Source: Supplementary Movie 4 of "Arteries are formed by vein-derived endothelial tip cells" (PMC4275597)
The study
The authors amputate fins of adult zebrafish and film blood vessels growing back in living, anaesthetised fish by confocal microscopy, to follow endothelial cell behaviour and test the role of the chemokine receptor Cxcr4a.

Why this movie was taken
To record endothelial cell divisions in a regenerating fin of a homozygous cxcr4a um20 mutant, for comparison with wild type. Tg(fli1a:nEGFP)y7 marks nuclei of all endothelial cells (green); Tg(-0.8flt1:RFP)hu5333 marks arterial endothelial cells (red). Two panels show the same field: proliferating cells are marked by open circles on the left and filled dots on the right. Marker colours give vessel of origin: yellow, lateral vein; red, artery; turquoise (green in the legend), medial vein. The opening frame carries a legend and, along the bottom, the labels Vein, Artery, Vein, Artery, Vein. Frames are 15 min apart over 24 h; the printed clock ends at 23:45. The related migration movies start 9 days after amputation; this is not stated for this one. No scale is given.

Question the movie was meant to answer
In the mutant, which endothelial cells divide during 24 h, where, and how many from each vessel type?

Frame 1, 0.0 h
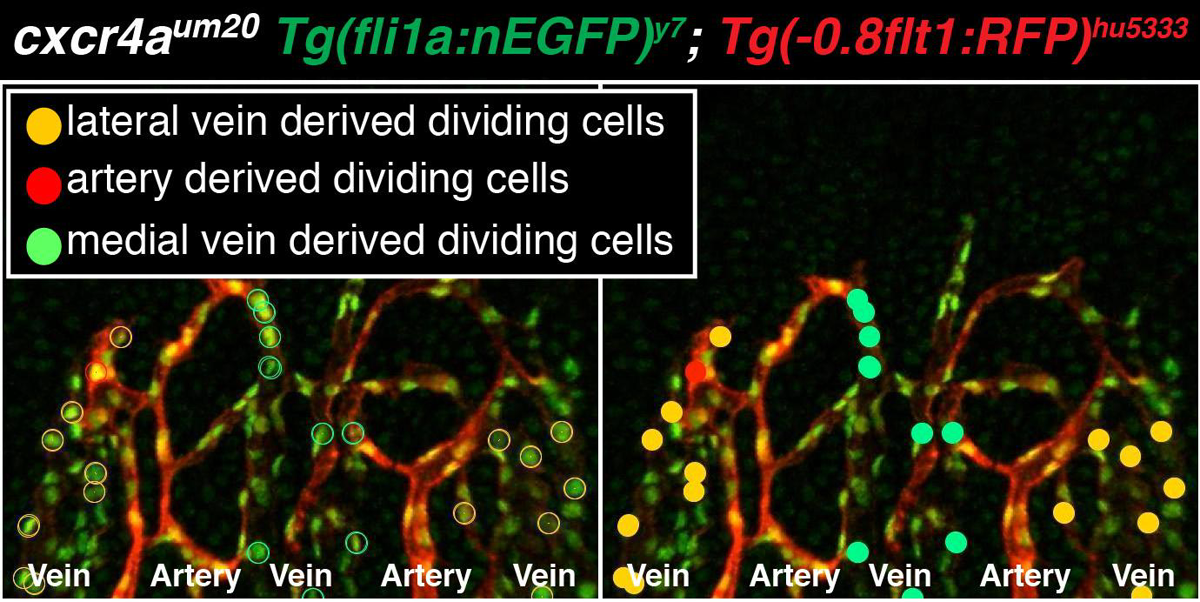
The regenerating fin is rebuilding a vascular bed in which arteries carry blood toward the tip and veins return it. Here two arteries alternate with three veins, two lateral and one medial. fli1a:nEGFP reports every endothelial nucleus, while flt1:RFP reports arterial identity. In regenerating fins, endothelial cells of venous origin are known to divide, migrate toward the front and contribute to new arteries. Cxcr4a, a chemokine receptor, can guide such migration, so this mutant tests whether proliferation persists without it and which vessels supply the dividing cells.

The mutant has already revascularised much of the stump: RFP-rich arteries run distally and bend into irregular loops and cross-connections toward the medial vein, so losing Cxcr4a has not abolished vessel growth or flt1 expression. A slender, nucleated sprout reaches beyond the loops into tissue without visible vessels. The faint scattered nuclei there are probably non-endothelial background.

The authors' marks sit mostly on cells of venous origin, along both lateral veins and the medial vein up to its distal arc, with only one artery-derived cell marked. These are probably cells later seen to divide; a single frame shows no division, and origin rests on the authors' tracking.

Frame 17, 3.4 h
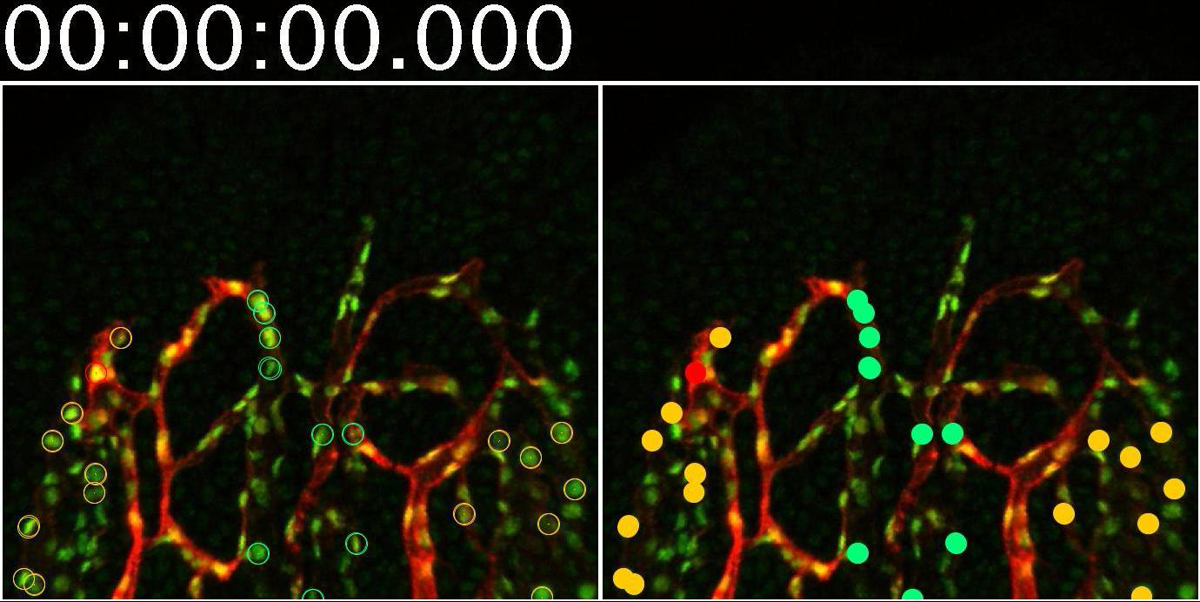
The vessels have not advanced: the printed clock still reads zero, so this is the starting state rather than 3.4 h of growth, and it says nothing yet about division or migration rates.

With the legend gone, the front of the left-hand bed can be seen. The artery's loop arches over into the medial vein side, and short RFP-positive spurs project from its crest into tissue without visible vessels. These are probably small sprouts or endothelial protrusions, though only later frames can show whether they extend.

Several marked medial-vein-derived cells line the returning limb of this loop, next to its strongly RFP-positive crest, and another lies against an RFP-rich branch nearer the fin's centre. Vein-derived cells therefore already sit where venous and arterial vessels join. About 15 marks belong to the lateral veins, about ten to the medial vein and one to an artery, so the tracked proliferating pool is overwhelmingly venous in origin.

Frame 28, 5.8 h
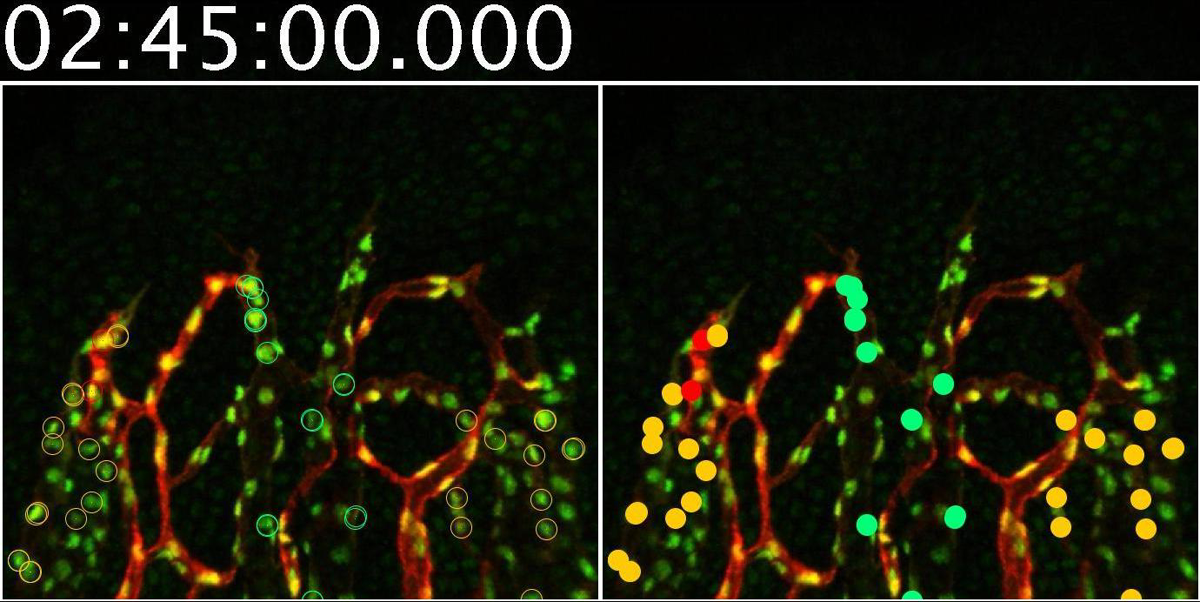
The mutant's endothelium is proliferating without Cxcr4a, mostly in the veins. In 2 h 45 min by the printed clock, the authors' lateral-vein marks rise from 15 to about 21 as single marks become close pairs, supporting the earlier reading that they flag dividing cells. The marked artery-derived cell also yields two within 30 min, and two medial-vein-derived cells along the loop's returning limb divide by about one hour. Mitosis itself shows in the artery-derived cell: its nuclear EGFP dims and spreads at 0:15, then re-forms as two nuclei, as expected when the nuclear envelope breaks down and is rebuilt.

Daughters then separate along the vessel: one artery-derived daughter moves to the distal tip, while its sister stays behind. Many marked venous cells shift distally while the arterial framework barely moves, suggesting active migration rather than tissue drift; the leading medial-vein-derived cells reach the RFP-rich crest. Cxcr4a is therefore not required for all such movement, though its speed needs wild-type comparison.

Thin processes extend from the left lateral tip and the crest, probably filopodia-like probing by leading cells, but the loops themselves do not advance.

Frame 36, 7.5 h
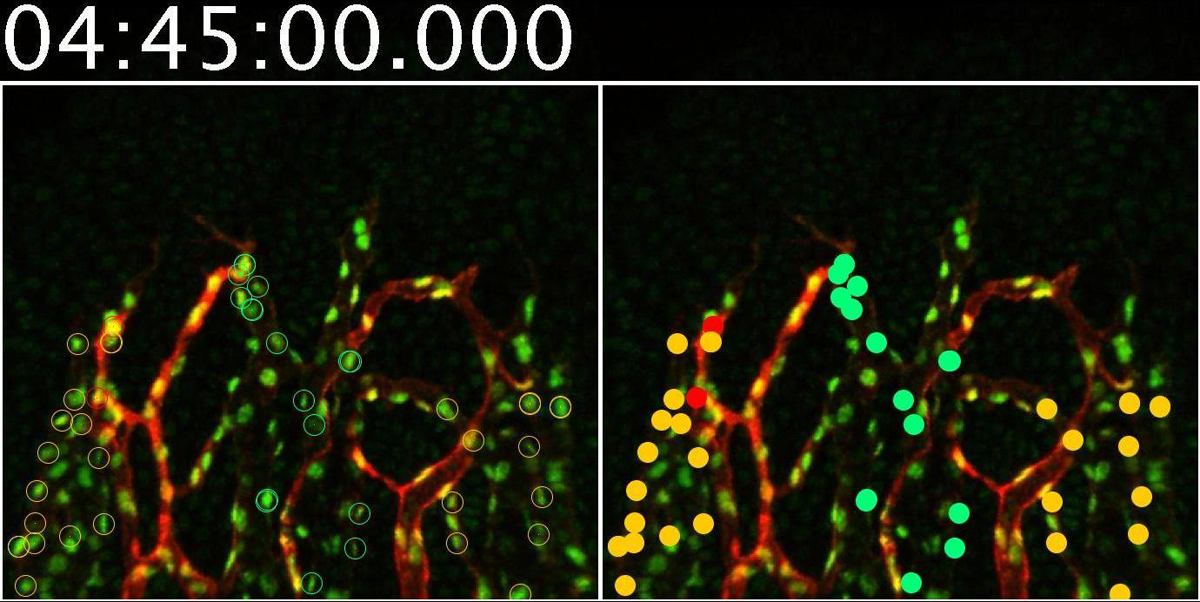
Proliferation continues in the mutant and remains venous: over two hours the lateral-vein marks rise from 21 to about 24, all in the left-hand vein, and the medial-vein marks from 11 to 13, while the artery-derived cells stay at two. Both medial-vein divisions, at about 3:00 and 3:45, occur in the vein behind the left loop, while the marked cells on the loop's returning limb only spread apart. Cell production is therefore not confined to the front.

Daughters again separate unequally. One upper lateral-vein cell divides by 3 h; one daughter travels distally and the other stays near the division site. This probably lets a vein feed its front without emptying its trunk, though nothing here shows stable leader and follower fates.

Medial-vein-derived cells also advance to the crest's tip, beside a thin RFP-positive process that lengthens into avascular tissue. Contact with the strongly RFP-positive segment is clear, but whether these cells join the artery or switch on flt1 is not. The arterial loops barely change, so cell supply currently outpaces visible vessel extension.

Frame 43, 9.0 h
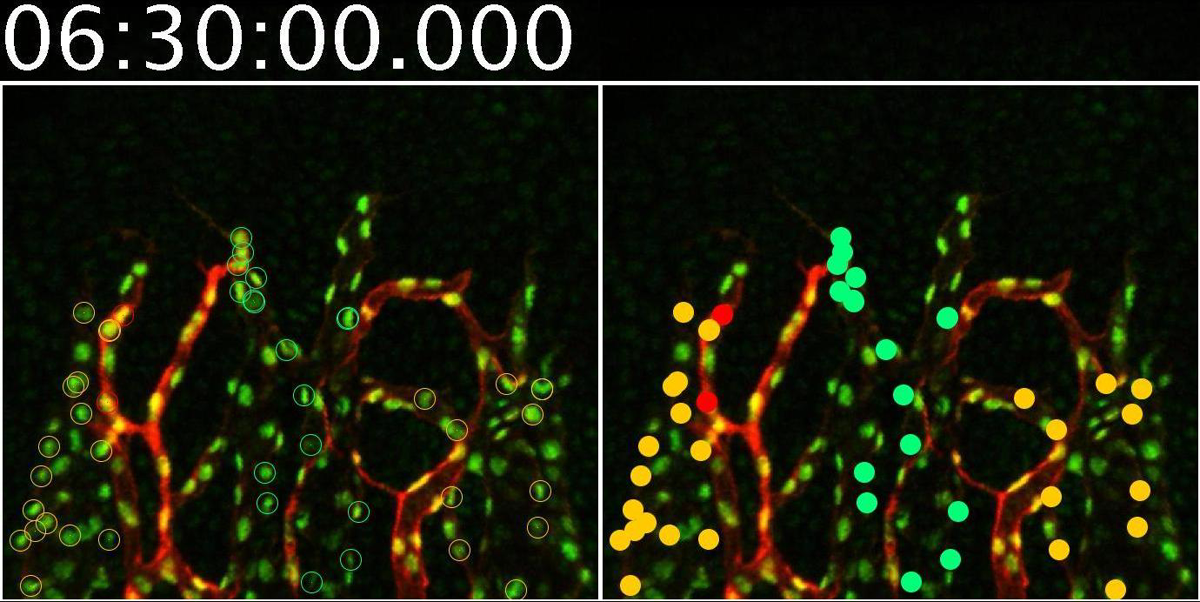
The mutant's vessels are now starting to lengthen as well as multiply, so cell supply no longer simply outpaces extension. The left-hand lateral branch pushes its leading nucleus distally, and strong RFP now follows it almost to the tip, while the junction behind it stays put. The central slender sprout's nuclei also advance, so leading cells are moving relative to the arterial framework.

Division remains venous and nearly as frequent, with four in 1 h 45 min. A lateral-vein-derived cell divides on each side, near the fin base on the left at 5:00 and below the curved RFP-positive spur on the right at 5:30; one faint cell stops being tracked, so lateral marks reach only 25. Medial-vein-derived marks rise from 13 to 15: one cell divides well behind the front, and another among the crest's leading cells by 6:30, so migrating cells there need not stop cycling. Artery-derived marks stay at two.

On the right, lateral-vein-derived cells shift inward along the RFP-positive loop and its cross-branch. That suggests venous cells entering arterial-type vessels without Cxcr4a, though overlap with the vessel leaves their own flt1 state uncertain. The loop's lower limb looks thinner, probably remodelling or a focal change.

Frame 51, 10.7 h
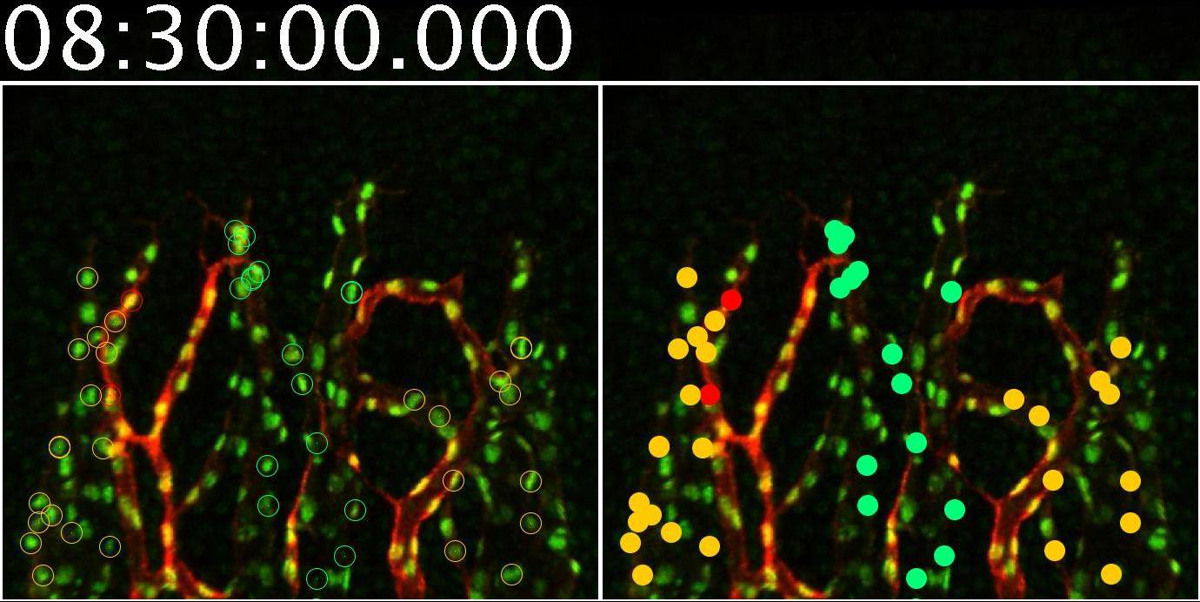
The mutant endothelium has shifted from division towards rearrangement. Over two hours only one new division is evident: by 7:00 a lateral-vein-derived cell divides inside the left RFP-positive branch, just behind the leading artery-derived cell. Venous descendants can therefore still proliferate within an arterial-type vessel without Cxcr4a. Both daughters look RFP-positive, although the overlapping arterial cells could supply that signal. Two crowded lateral-vein marks merge into one, probably overlapping cells rather than loss. Medial-vein marks stay at 15, artery-derived at two.

Migration continues. From a close pair in the left vein, one cell moves inward to the branch while its neighbour stays lateral, again suggesting that veins feed arteries without being emptied.

At the left-hand crest, medial-vein-derived cells separate: three gather at the tip and three stay on the returning limb, exposing an RFP-positive bridge between. Thin processes there now fork, probably searching for direction or partners. The left lateral, central and right lateral sprouts all move their leading nuclei distally, while the main arterial loops hold their positions.

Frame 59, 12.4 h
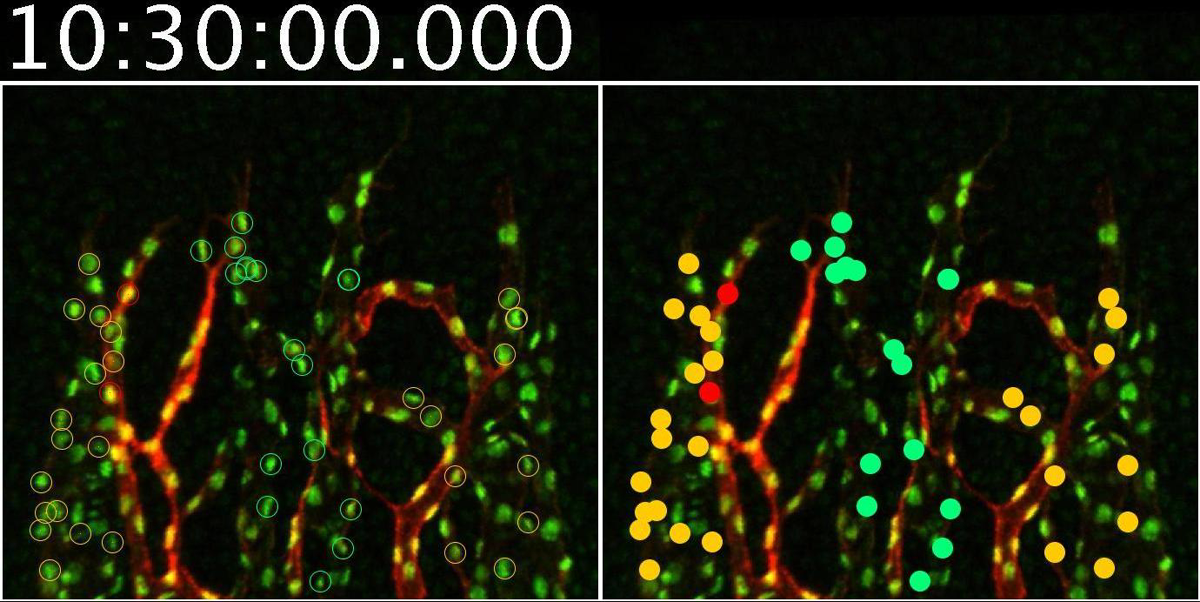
The mutant endothelium is only rearranging: in two hours no new division appears. Two lateral-vein-derived cells lying over each other in the left vein at 8:30 slide apart again from 8:45, which restores that count to 26 without adding a cell. Medial-vein marks stay at 15 and artery-derived at two.

At the left crest, one medial-vein-derived cell leaves the tip cluster after 9 h 45 min and moves across the arterial tip toward the lateral branch, whose leading process also bends inward. This may be the start of an anastomosis, but no continuous vessel is clear. Vein-derived cells can evidently travel past the strongly RFP-positive segment; whether this one switches on flt1 is unclear.

Neighbours also trade places. Two lateral-vein-derived cells swap order in the left branch, and one overtakes another beside the right sprout, so leading position there is not fixed. Similar overtaking occurs in other angiogenic sprouts. The central sprout sends a long, thin process well ahead of its slowly advancing nuclei, probably exploratory probing.

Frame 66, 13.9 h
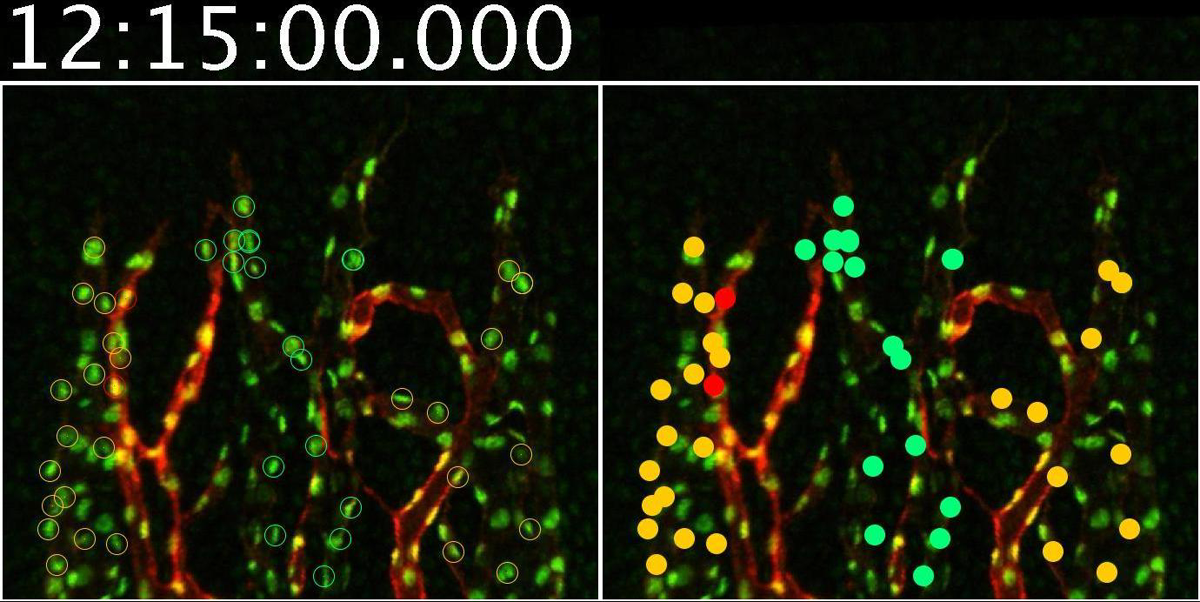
The mutant endothelium is now rearranging without visible new division: over 1 h 45 min the marks stay at 26 lateral-vein, 15 medial-vein and two artery-derived cells. The lull may mean that the earlier cohort has left the cycle for now, but it cannot be blamed on Cxcr4a loss without wild-type data.

Movement is not uniformly distal. A left lateral-vein pair splits, one cell going distally while its partner stays, whereas a medial-vein-derived cell well behind the front backs steadily toward the fin base as its neighbour holds still. Individual cells therefore steer separately. The left lateral branch's leading nucleus also slips back while its RFP-positive process still points inward, and the crest cell that had headed toward it stalls, so the possible anastomosis has not progressed.

Elsewhere the front advances: the right and central sprouts move their nuclei distally, a medial-vein-derived cell follows behind the central pair, and the crest's leading cell moves up beside a now stouter RFP-positive process, probably an early sprout.

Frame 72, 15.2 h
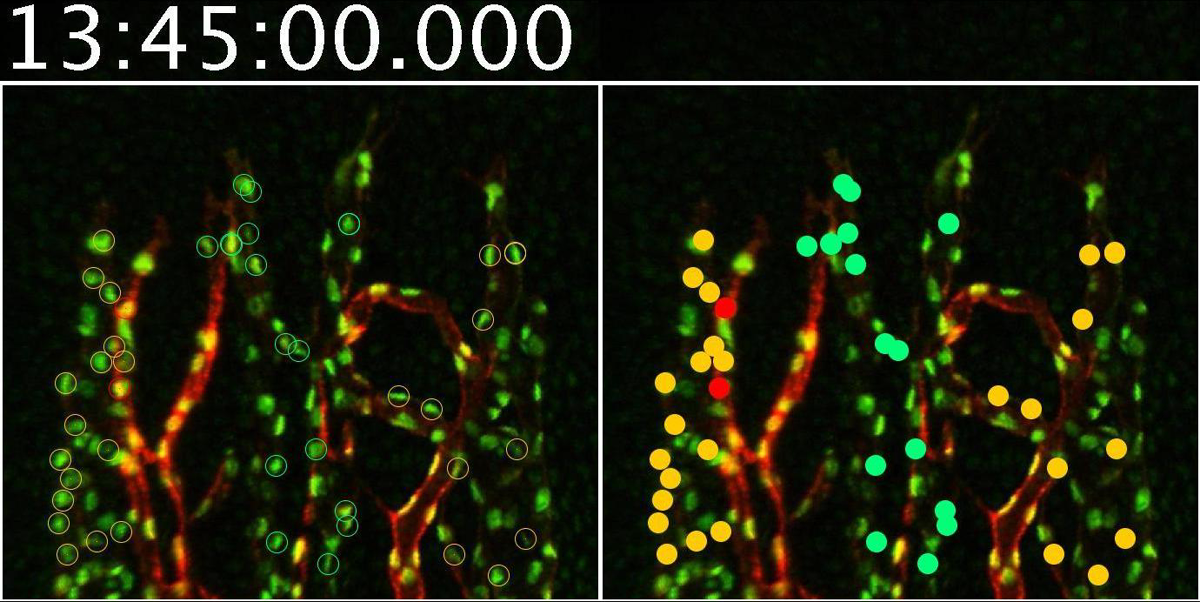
At the left crest the mutant endothelium divides again, ending a pause since 7:00. A medial-vein-derived cell leaves the cluster after 12:15, climbs toward the sprout, and by 13:15 has become two; its nuclear EGFP dims just before. One daughter continues up to the leading cell beside the RFP-positive process, while the other drops back. A vein-derived cell can thus divide while migrating, without Cxcr4a, and supply a follower to what is becoming a sprout. The medial-vein count looks unchanged at 15 because two cells at the arterial tip now overlap; lateral-vein marks hold at 26 and artery-derived at two.

Proximity alone does not mark division: well behind the front, another medial-vein-derived cell simply moves distally up to a neighbour. The marked cell behind the central nuclei also advances steadily, while that sprout's long process gives way to shorter, splayed ones, probably a change of search direction. In the right sprout, two lateral-vein-derived cells draw level and separate sideways.

The central loop's lower limb fades to roughly a fifth of its RFP at 5:15 and shows a gap near its corner, while the artery trunk stays bright, so it is probably regressing, although a focus change could add to it. The upper artery-derived cell slips slightly toward the fin base, and the possible anastomosis remains open.

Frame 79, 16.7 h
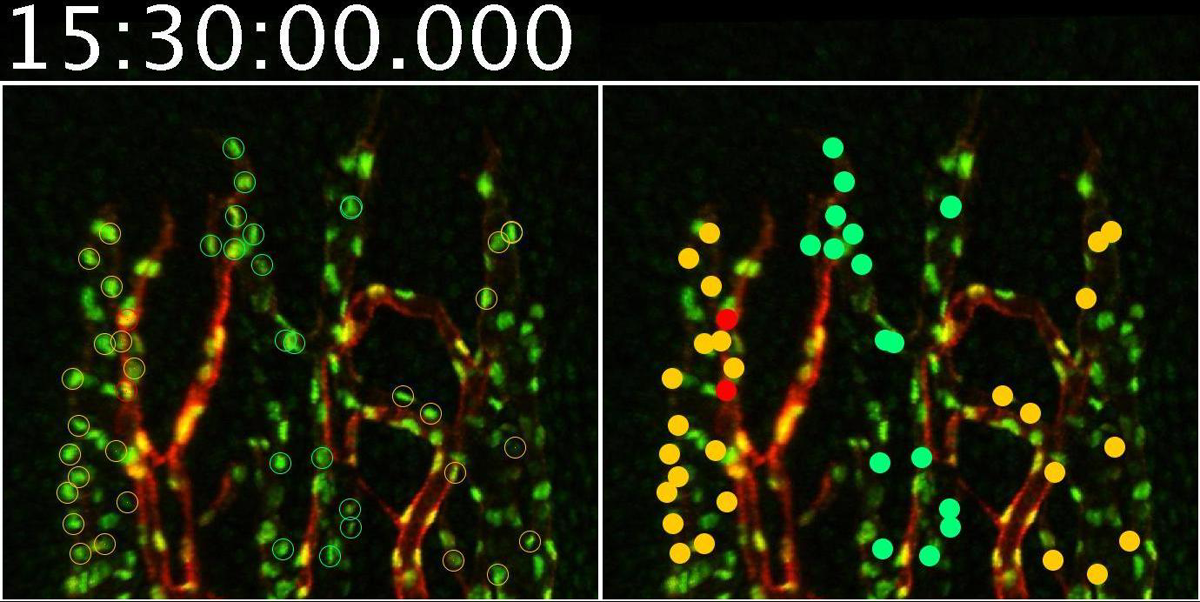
The mutant endothelium returns to rearrangement at the left crest, with no new marked division. The two cells overlapping at the arterial tip slide apart from 14:15, which brings the visible medial-vein count to 16; one then climbs toward the sprout while the other stays. Lateral-vein marks hold at 26 and artery-derived at two.

Ahead of them, the dimmer, recently divided cell probably overtakes the former leader by about 14:15 and then draws well ahead behind a thin, faint process. Leading position is therefore not fixed in this sprout either, and division does not hold a cell back for long. The climbing cell stretches the group into a file, strengthening the case for a sprout, and migration from the arterial tip now supplies its length.

In the right sprout, the two cells that had separated sideways advance and draw together, without division. The central follower closes on leading nuclei that barely move. In the central loop a faint RFP strand again spans the thinned lower limb by 15:00, so its gap was not yet a lasting loss. The possible anastomosis remains stalled.

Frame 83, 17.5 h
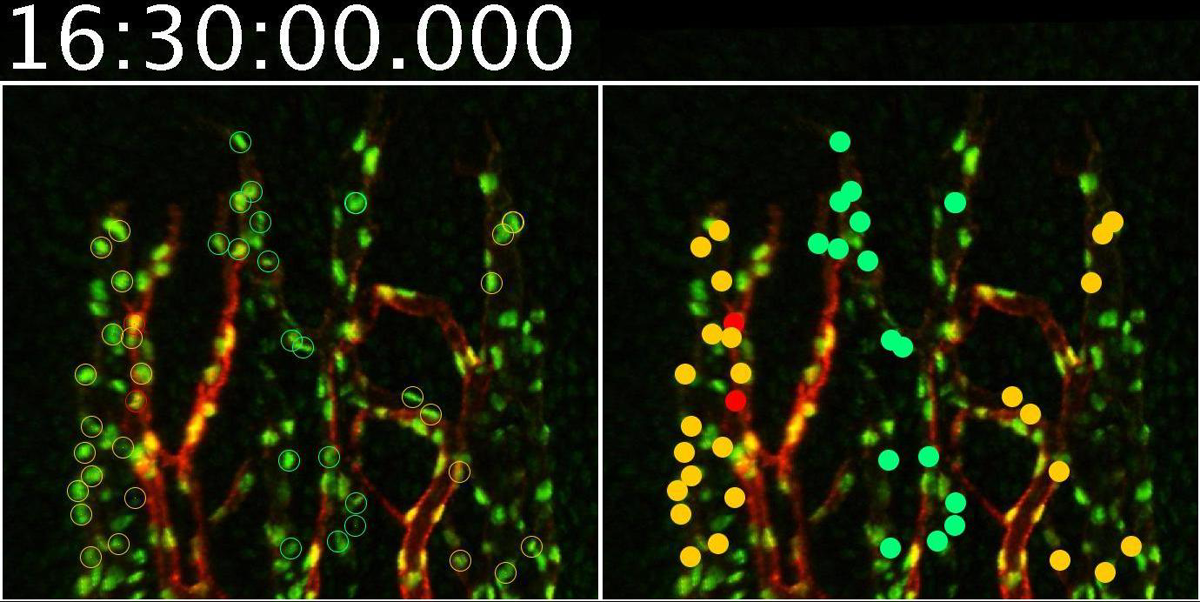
The mutant endothelium rearranges for another hour with no new marked division. Medial-vein marks stay at 16 and artery-derived at two. Lateral-vein marks drop to 25 because one in the right lateral vein vanishes at 16:30; its nucleus was already faint, so the cell probably left focus or could no longer be tracked, and death is not shown.

At the left crest, the medial-vein-derived cell that left the arterial tip keeps climbing. In the last 15 min the sprout's second cell slips back to meet it, while the leading cell holds its distal position. Their closeness is therefore convergence, not division, and the file behind the leader is still fluid.

Followers elsewhere also gain on leaders, notably the rear lateral-vein-derived cell in the right sprout. In the left RFP-positive branch, the lower artery-derived cell edges toward the fin base, and a crowded pair of unmarked nuclei spreads along the vessel, probably neighbours rearranging, although an uncounted division is possible. The possible anastomosis is still not evident.

